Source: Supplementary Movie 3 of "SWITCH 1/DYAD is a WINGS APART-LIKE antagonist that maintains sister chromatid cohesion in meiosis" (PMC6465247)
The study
The authors work on male meiosis in Arabidopsis thaliana anthers. They ask how cohesin, the protein complex that holds sister chromatids together, is kept on and taken off chromosomes, and what the proteins SWI1 and WAPL have to do with it.

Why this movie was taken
It follows cohesin in living male meiocytes of a swi1 mutant; other movies show the wild type and other genotypes. Green is REC8-GFP, a functional reporter for the meiosis-specific kleisin subunit of cohesin. There is one panel and one colour, with no separate DNA marker. A flower bud was dissected to expose anthers, embedded in medium and imaged by confocal microscopy. The movie starts at an early zygotene-like stage and runs for 21 h. The printed clock goes from -1200 to 60 min; what time 0 marks is not stated for this movie. The stated scan interval is 15 min, but 126 frames over 21 h suggest about 10 min per frame. Scale bar 10 µm.

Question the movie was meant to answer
Where is the REC8-GFP signal in swi1 male meiocytes, and how do its distribution and strength behave over time?

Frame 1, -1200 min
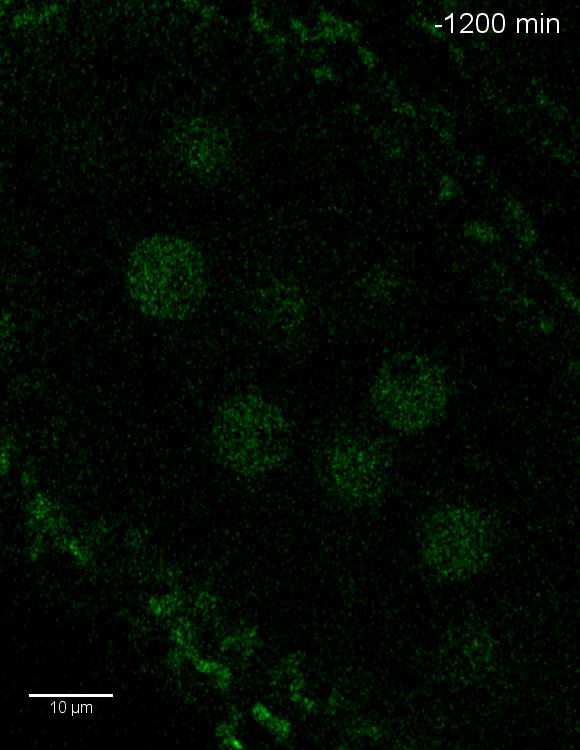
The male meiocytes fill the anther locule, enclosed by tapetum and outer wall layers, and at this early zygotene-like stage their cohesin is inside the nuclei. Cohesin is a ring complex that holds sister chromatids together and helps build the chromosome axis on which homologues pair and recombine. REC8 is its meiotic kleisin, the subunit that closes the ring. In wild-type meiosis, REC8 lies along the axes as threads. WAPL opens and releases much of the cohesin during prophase I, and separase cleaves the remainder in two steps at the anaphases. The experiment asks whether cohesin stays on chromosomes without SWI1, which may shield it from WAPL.

Here REC8-GFP fills roughly spherical nuclei, the largest about 9 µm across, and is near background in the surrounding cytoplasm, so the protein is made and imported without SWI1. The signal is weak and grainy, without convincing continuous threads. This could mean that much REC8 is unbound or sparsely loaded, but noise at this low signal could also hide fine axes, and there is no DNA marker to check against. The fainter nuclei are probably cut off-centre by the optical section. The irregular bright patches in the anther wall are probably plastid autofluorescence, since REC8 is meiosis-specific.

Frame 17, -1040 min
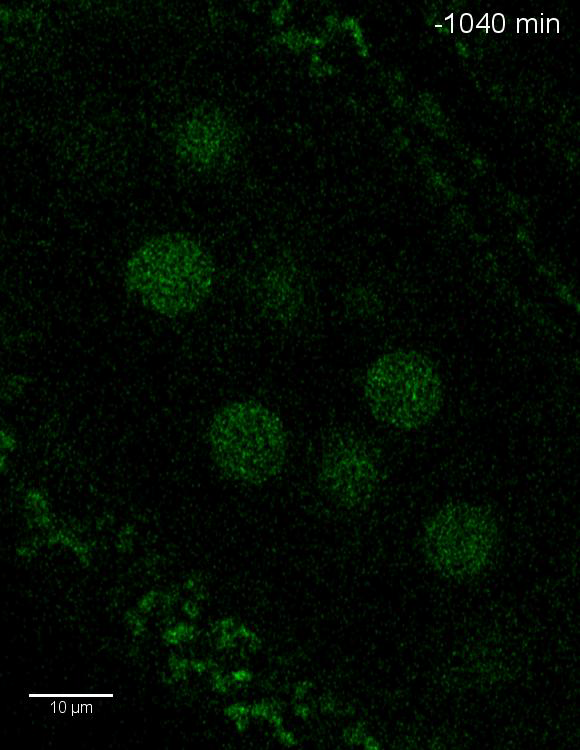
The meiocytes go on accumulating nuclear REC8 over these 160 minutes but still do not resolve it into the long axis threads expected of wild-type zygotene. The best-focused nuclei remain round and about 9 µm across, with grainy REC8-GFP filling them. All four are 20–35% brighter by -1040 min at unchanged width, while the wall plastids hardly brighten. Single nuclei fade and brighten as they drift through the optical section, but a shared rise at constant width makes continued REC8 supply likely. One nucleus now has a few short bright streaks, possibly axis fragments, though noise could produce them.

Around -1120 min some nuclei showed a dark, rounded interior region, probably the nucleolus, from which REC8 is largely excluded.

Stable or rising total signal does not mean stable cohesion: WAPL opens the ring without cutting REC8, so released cohesin could stay in the nucleoplasm and still fluoresce. The diffuse pattern therefore fits poor retention on chromosomes without SWI1, but cannot separate bound from free REC8. No nucleus shows chromosome condensation or division.

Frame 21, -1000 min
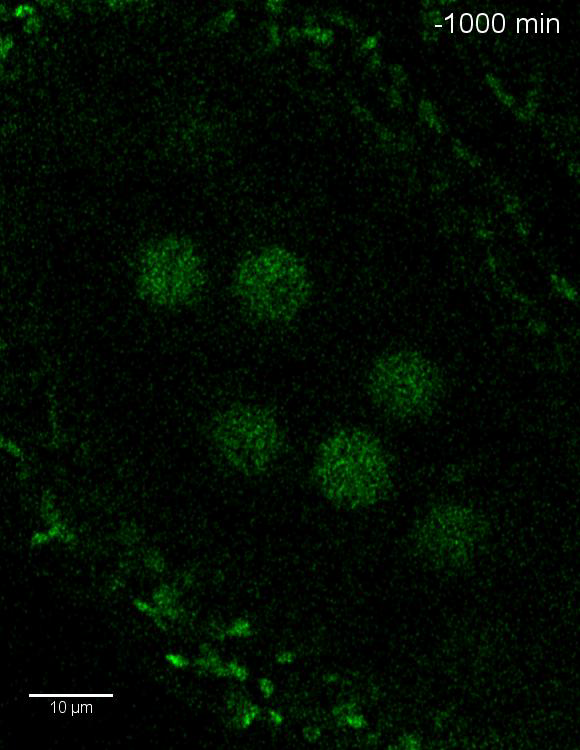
The meiocytes hold their REC8 in the nucleus without visible reorganisation over these 40 minutes, so nothing here indicates progress to condensation or cohesin removal. Individual nuclei seem to gain or lose REC8-GFP, but the changes are reciprocal and reversible: the nucleus nearest the upper wall brightens until -1020 min and then almost vanishes, while a central one disappears and returns at full strength. Synchronous loss or proteolysis of REC8 would not reverse within 10 to 20 minutes in this way; the optical section moved through cells at different depths.

Near-equatorial sections of several nuclei still show grainy REC8 throughout, without continuous axes. At -1020 min one nucleus again has a rounded interior zone poor in REC8, probably its nucleolus, as expected for a prophase nucleus that is still intact. The short streaks noted at -1040 min do not persist in that nucleus, which weakens their reading as axis fragments, although its section has also changed.

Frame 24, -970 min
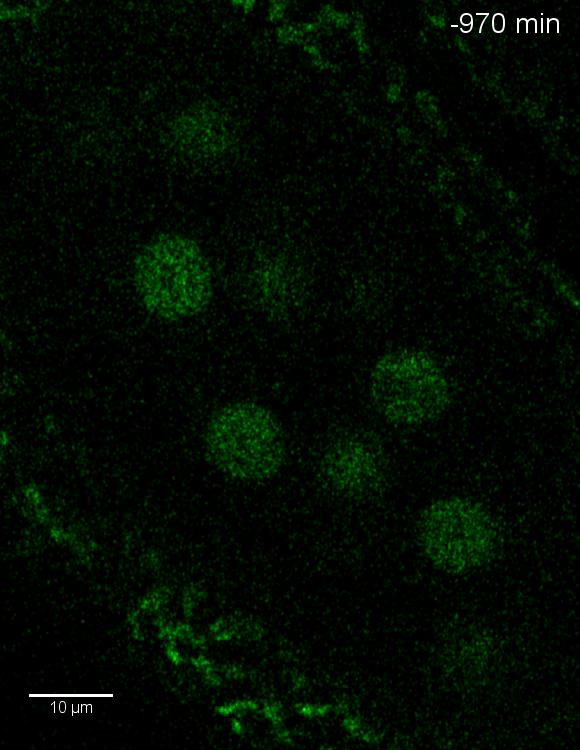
The meiocytes remain in prophase with their REC8 still confined to intact nuclei, and cohesin shows no loss or reorganisation over these 30 minutes. The apparent gains and losses come almost entirely in the last 10 minutes and go in opposite directions: two central nuclei dim while their neighbours brighten, faint nuclei emerge at both ends of the locule, and the pattern of wall plastids changes too. A shift in the optical section explains all of this; a wave of cohesin removal would not spare or brighten neighbouring cells and alter the wall.

The new section cuts four nuclei near their widest, still about 9–10 µm across, and REC8-GFP fills each one to a crisp edge. That sharp limit suggests a nuclear envelope still retaining the protein. The nucleus nearest the upper left wall looks mottled, with short streaks at most. Even in these better sections no long axes appear, which modestly strengthens the idea that much REC8 is unbound or poorly retained without SWI1, though noise could still hide fine threads.

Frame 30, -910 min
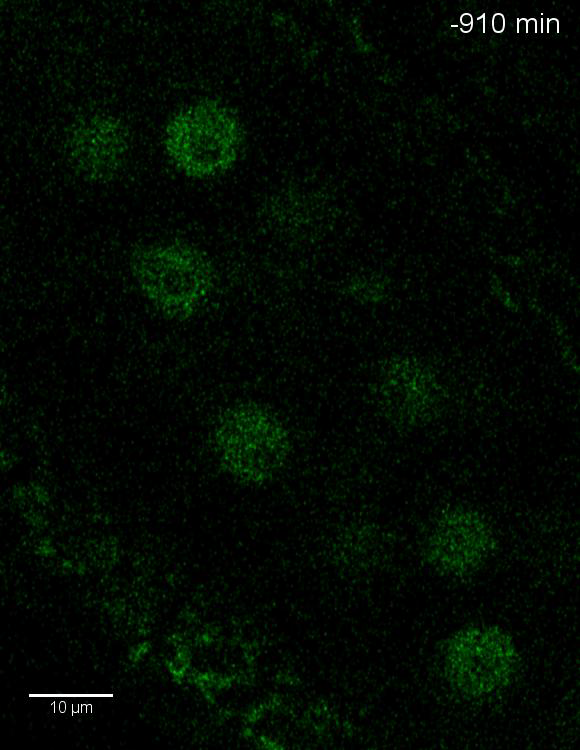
The meiocytes stay in prophase with REC8 inside intact nuclei, and for most of this hour cohesin shows neither loss nor relocation: the same nuclei keep their size and grainy fill until -920 min. Only at -910 min does the picture change, and unevenly. Two nuclei in the middle of the locule fade, two near its ends come up to full width and the wall plastids change pattern, so the optical section has jumped again and REC8 has not been removed.

The new section is informative because it cuts two neighbouring nuclei through a rounded interior zone poor in REC8, about 2–3 µm across. This is probably the nucleolus, and its persistence fits cells that have not reached late prophase. In one of them REC8-GFP forms a slightly brighter rim around the zone, perhaps chromatin packed against the nucleolus, though noise could exaggerate it. Elsewhere REC8 remains grainy, with no continuous axes, so a largely unbound pool is still plausible but unproven.

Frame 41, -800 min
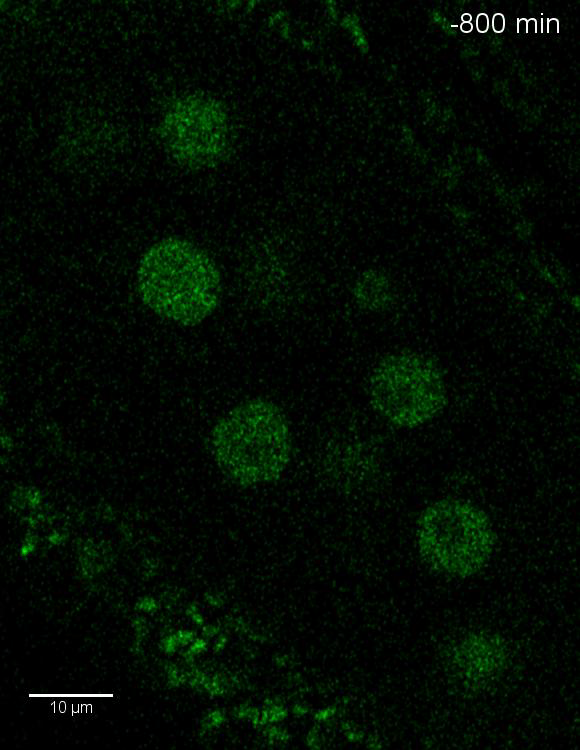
The meiocytes remain in prophase, and over these 110 minutes their nuclei keep REC8 without visible axis formation, condensation or loss. The rounded REC8-poor zone comes into view repeatedly in several nuclei, including the one at the lower end of the locule at -870 min. Its recurrence strengthens the reading as a nucleolus, and its shifting position could reflect nuclear rotation as well as section depth. It seems to vanish from one upper nucleus only at -800 min, when neighbouring nuclei and wall plastids also change, so the section has probably moved off it; nothing indicates nucleolar breakdown.

Four nuclei, 9–10 µm across, are now cut near full width, and REC8-GFP fills them almost evenly to a crisp edge, with no long threads. Repeating this in good sections makes a largely soluble or weakly held REC8 pool more likely, as expected if WAPL removes cohesin unopposed without SWI1. Noise still prevents excluding a fine bound fraction.

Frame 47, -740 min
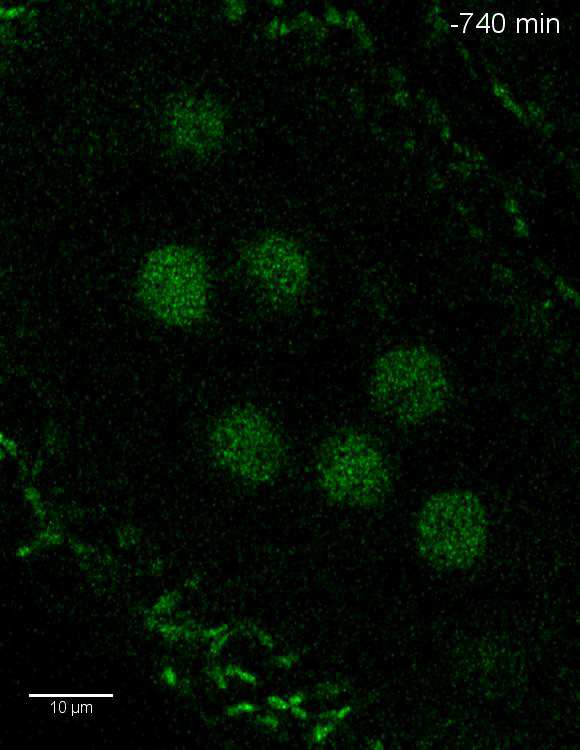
The meiocytes stay in prophase, and their nuclei keep REC8 without visible axis formation or loss over this hour. From about -770 min two neighbouring nuclei gradually come into view in the middle of the locule, while the nuclei nearest its two ends fade and the wall plastids change pattern, so the section is drifting steadily through the anther. The emerging nuclei are blurred-edged, as expected for caps of spheres, and were almost certainly there all along.

They add cells to the sample: each shows the same grainy, threadless REC8-GFP as its neighbours, so the diffuse state appears common to the locule. That fits the synchrony known for Arabidopsis meiocytes.

The REC8-poor zone returns in the upper nucleus at -780 min, confirming that its nucleolus had only left the section at -800 min, and shows again in the lower nucleus at -760 min. Nucleoli therefore persist, with no sign of condensation or division.

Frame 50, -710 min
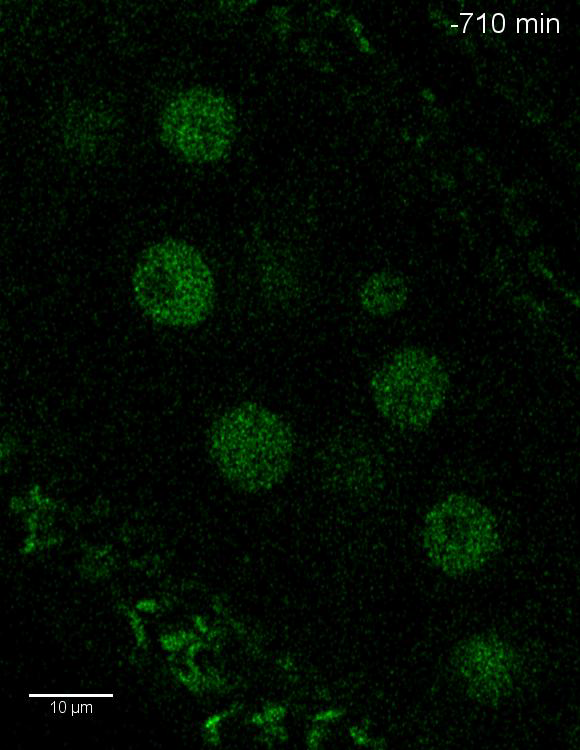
The meiocytes remain in prophase and keep REC8 in intact nuclei, with no visible axis assembly or cohesin removal over these 30 minutes. The two mid-locule nuclei that had just come into view fade again, while those nearest both ends of the locule gain signal. The lowest one appears, nearly vanishes and returns within 20 minutes, so the section is moving back and forth rather than drifting steadily one way, as I suggested at -740 min.

The upper left and lower right nuclei, each 9–10 µm across, again show a REC8-poor zone, so their nucleoli probably persist; REC8-GFP is otherwise grainy, without long threads. A profile only about 5 µm wide comes back near the right-hand wall, with a darker interior. It has come and gone there since the start at nearly the same width, so it is not a nucleus that has newly shrunk or condensed. It could be an off-centre cut through another meiocyte nucleus, its dark area perhaps a nucleolus near the nuclear edge, or a genuinely small nucleus.

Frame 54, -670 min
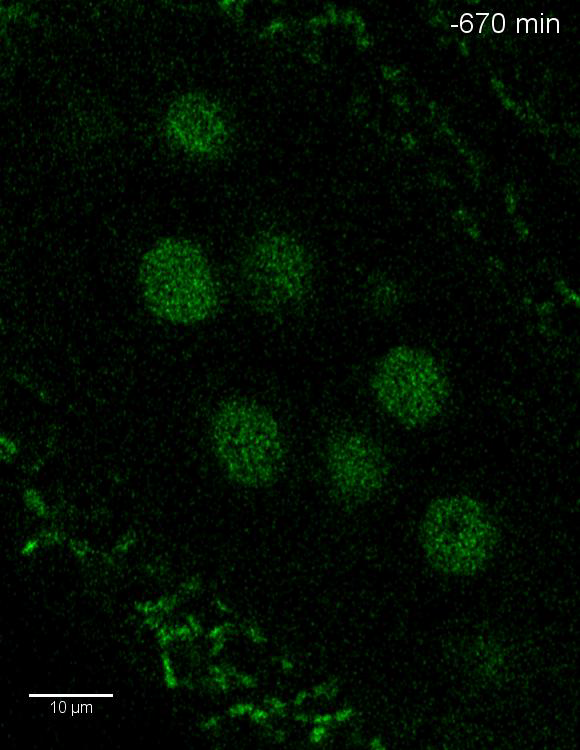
The meiocytes remain in prophase, and their nuclei keep REC8 without net loss or lasting reorganisation over these 40 minutes. The two mid-locule nuclei gain signal by -690 min, dip at -680 min and rise again at -670 min. The lowest nucleus and the small one near the right-hand wall do the reverse, a seesaw that fits back-and-forth movement of the section but not cohesin turnover. The small profile dwindles without brightening, supporting an off-centre cut through a nucleus rather than condensing chromatin.

The upper left nucleus shows its REC8-poor zone most clearly at -690 min and looks evenly filled by -670 min, while the lower right nucleus still has its zone, so general nucleolar breakdown is unlikely. Some nuclei look more mottled at -680 and -670 min, with short bright streaks of REC8-GFP. These could be sparse bound cohesin or uneven chromatin, but they do not persist or join into long axes, and noise could produce them.

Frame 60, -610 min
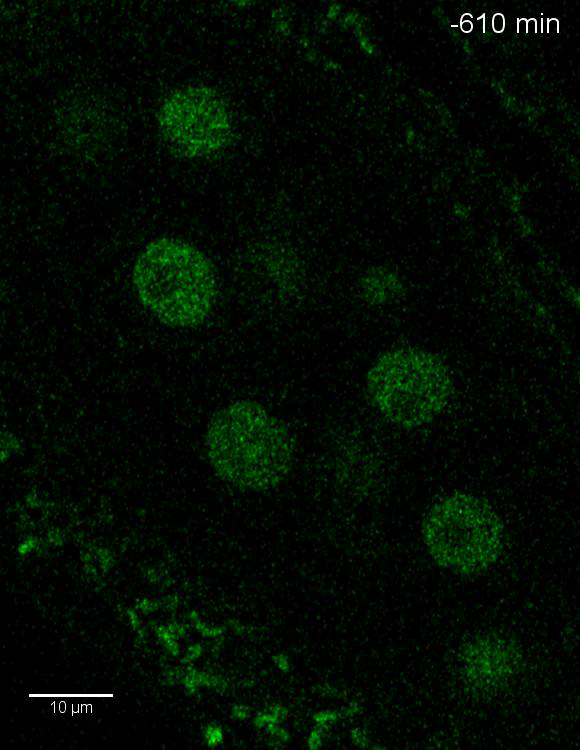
The meiocytes remain in prophase, and over this hour their nuclei neither lose REC8 nor assemble it into visible long axes. The two mid-locule nuclei weaken and partly recover about every 20 minutes, while the lowest nucleus and the small one near the right-hand wall mostly do the opposite, so the section is still rocking. By -610 min it favours the second pair. The small profile regains signal at about 5 µm wide, so its earlier dwindling was not cohesin loss.

The upper left nucleus shows its REC8-poor zone again at -640, -620 and -610 min, which confirms that its nucleolus had only left the section at -670 min. The lower right nucleus keeps its zone, and the right-central one shows a similar zone at times. The widest nuclei remain about 10 µm across and sharply bounded, with no sign of condensation. REC8-GFP still fills them as grain, with short streaks in the uppermost nucleus at -610 min that could be bound fragments or noise. A largely unbound pool therefore remains likely, but unproven.

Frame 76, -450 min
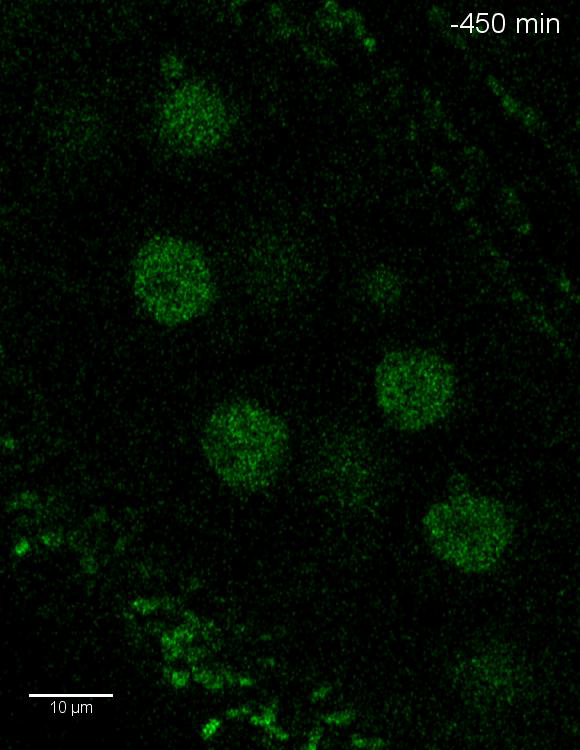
The meiocytes remain in prophase over these 160 minutes, and their nuclei hold REC8 at a similar level with no long axes, condensation or division. The lowest nucleus is brightest at -570 min, returns at -530 and -490, and is faint by -480 min, when the two mid-locule nuclei brighten, so the section is still rocking and cohesin is not being removed.

What is new is a small, faint body of REC8-GFP, about 2–3 µm across, beside the uppermost and lower right nuclei. Both bodies show first at about -510 min, clearly at -500 and again at -450 min but not clearly at -480 min, so they come and go with the section. They could be lobes of the nuclear envelope or small separate nuclear fragments; autofluorescent plastids are also possible, and without a DNA marker I cannot tell.

The lower right nucleus shows its REC8-poor zone well off-centre from -560 to -500 min, then only weakly. The upper left one still has its zone at -450 min, so its nucleolus probably persists. A largely unbound REC8 pool remains the likely reading.

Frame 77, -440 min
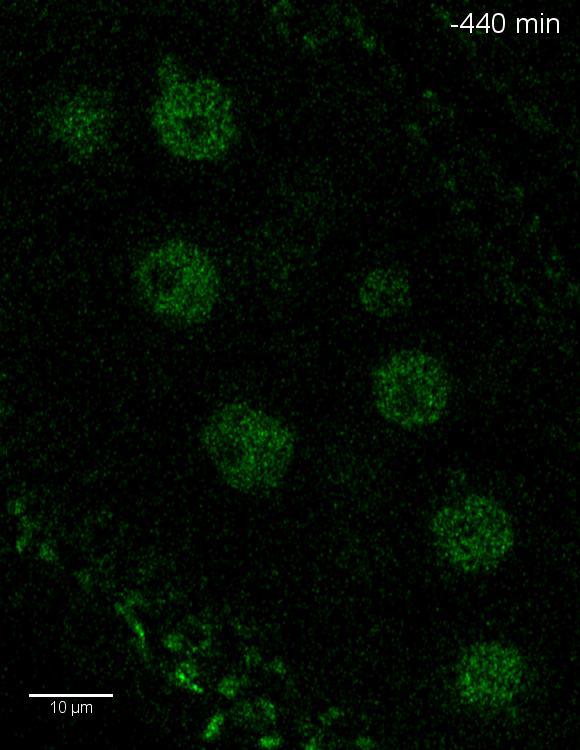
The meiocytes remain in prophase with REC8 in intact nuclei, and these 10 minutes bring a new optical section rather than a change in cohesin. The lowest nucleus returns at about 8 µm wide, another emerges beside the uppermost one and the small profile near the right-hand wall widens to about 6 µm, while the two faint mid-locule nuclei almost disappear and the wall plastids change pattern.

The new section passes through a REC8-poor zone in the uppermost and upper left nuclei, and less distinctly in the right-central and left-central ones. Nucleoli therefore probably persist in several cells at once, which argues against synchronous progress to late prophase. REC8-GFP around them is still grainy, without long axes.

The small body beside the uppermost nucleus now seems joined to it by continuous REC8-GFP. This favours a lobe of the nucleus over a plastid, though overlap within the section could mimic a connection. Its counterpart on the lower right nucleus is barely visible.

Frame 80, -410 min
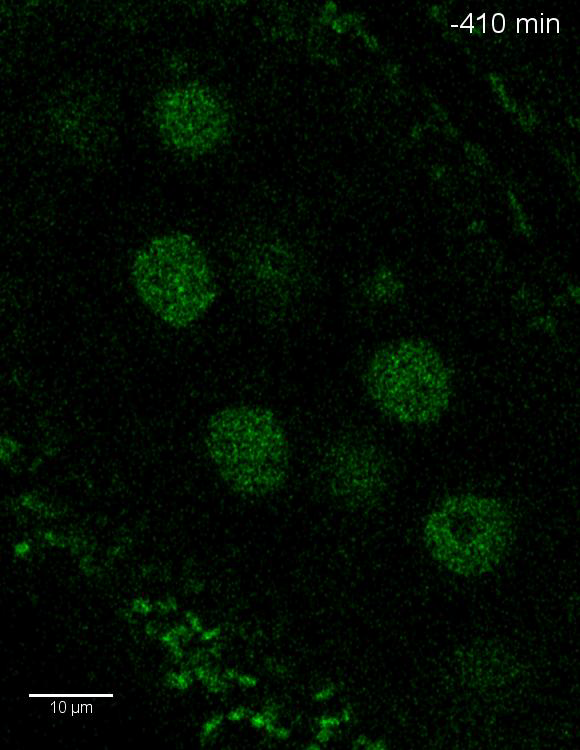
The meiocytes remain in prophase and their nuclei keep REC8 over these 30 minutes, with the section still rocking. The lowest nucleus fades at -430, returns at -420 and almost vanishes at -410 min, while the two mid-locule nuclei do the opposite, so cohesin is not being removed.

The upper left nucleus shows its REC8-poor zone at -440 and -420 min but looks evenly filled between and after, so its nucleolus lies at one depth and has not dissolved. The lower right nucleus shows its zone most sharply at -410 min, about 2–3 µm across. REC8-GFP elsewhere is still grainy, without long axes, so a largely unbound pool remains likely.

The small body beside the uppermost nucleus looks joined at -430 min, more distinct at -420 and faint at -410. Its counterpart by the lower right nucleus reappears faintly at -420 min, apparently separate. This weakens my preference for a nuclear lobe: a narrow-necked lobe or a detached fragment both fit.

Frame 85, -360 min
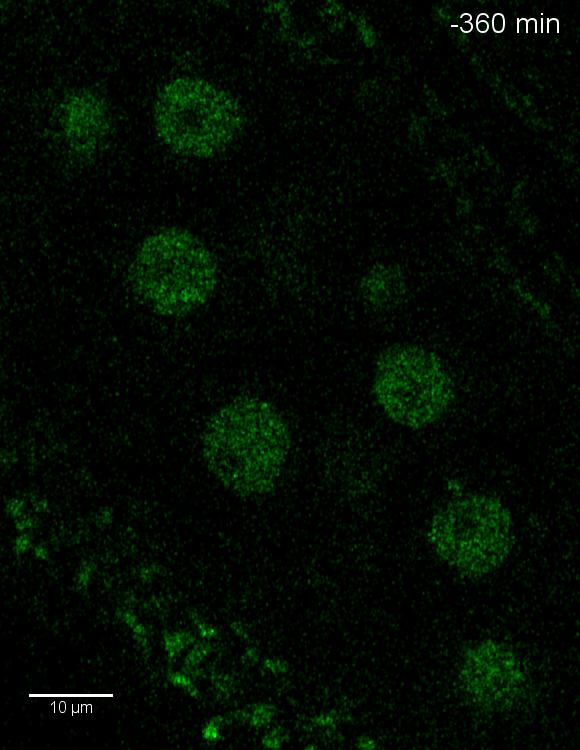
The meiocytes remain in prophase and keep their REC8 over these 50 minutes; cohesin shows neither loss nor axis assembly. The two faint mid-locule nuclei brighten at -390 and -370 min and fade in the frames between, while the lowest nucleus does the reverse, so the section is rocking about every 20 minutes.

By -360 min it has returned close to its depth at -440 min: the lowest nucleus is again about 8 µm wide and the neighbour of the uppermost one reappears. At this roughly matched depth, REC8-GFP is similarly strong and grainy 80 minutes later, better evidence for a stable nuclear pool than any single nucleus's brightness.

The small body beside the uppermost nucleus is clear at -400 and -380 min only, and its counterpart touches the lower right nucleus at -360 min. Both are probably lasting structures at fixed depths, lobes or fragments. The REC8-poor zone shows in the lower right nucleus at -380 min and the uppermost at -360 min, so nucleoli probably persist.

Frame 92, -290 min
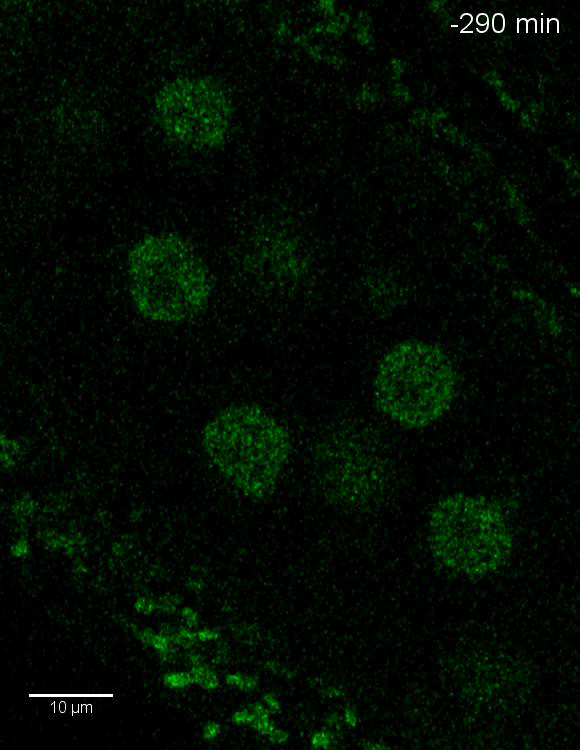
The meiocytes remain in prophase and keep most REC8 in their nuclei over these 70 minutes, with no visible axis assembly or condensation. The five main nuclei dim together by roughly 10%, and they are now about 9.5–10 µm across against about 9 µm in the early hours. Swelling dilutes a soluble pool, so this gentle dimming need not mean that REC8 is destroyed; bleaching could add to it.

The larger swings are still the section moving: the lowest nucleus weakens by -340 min, partly recovers at -310 and -300, and is almost gone at -290, while the two mid-locule nuclei do roughly the opposite. The uppermost nucleus also narrows at -290 min and loses its REC8-poor zone, as expected for a cut away from its middle. That zone had shown in several nuclei at -320 min, including the uppermost, right-central and lower right ones, so nucleoli probably persist. The left-central nucleus looks tapered at -290 min, but this may be a different cut through an uneven nucleus rather than remodelling.

The small body beside the uppermost nucleus recurs at -350, -310 and -300 min, and its counterpart by the lower right nucleus at -340 and -320. Their repeated return supports lasting structures, still either lobes or fragments. REC8-GFP remains grainy, consistent with a largely unbound pool.

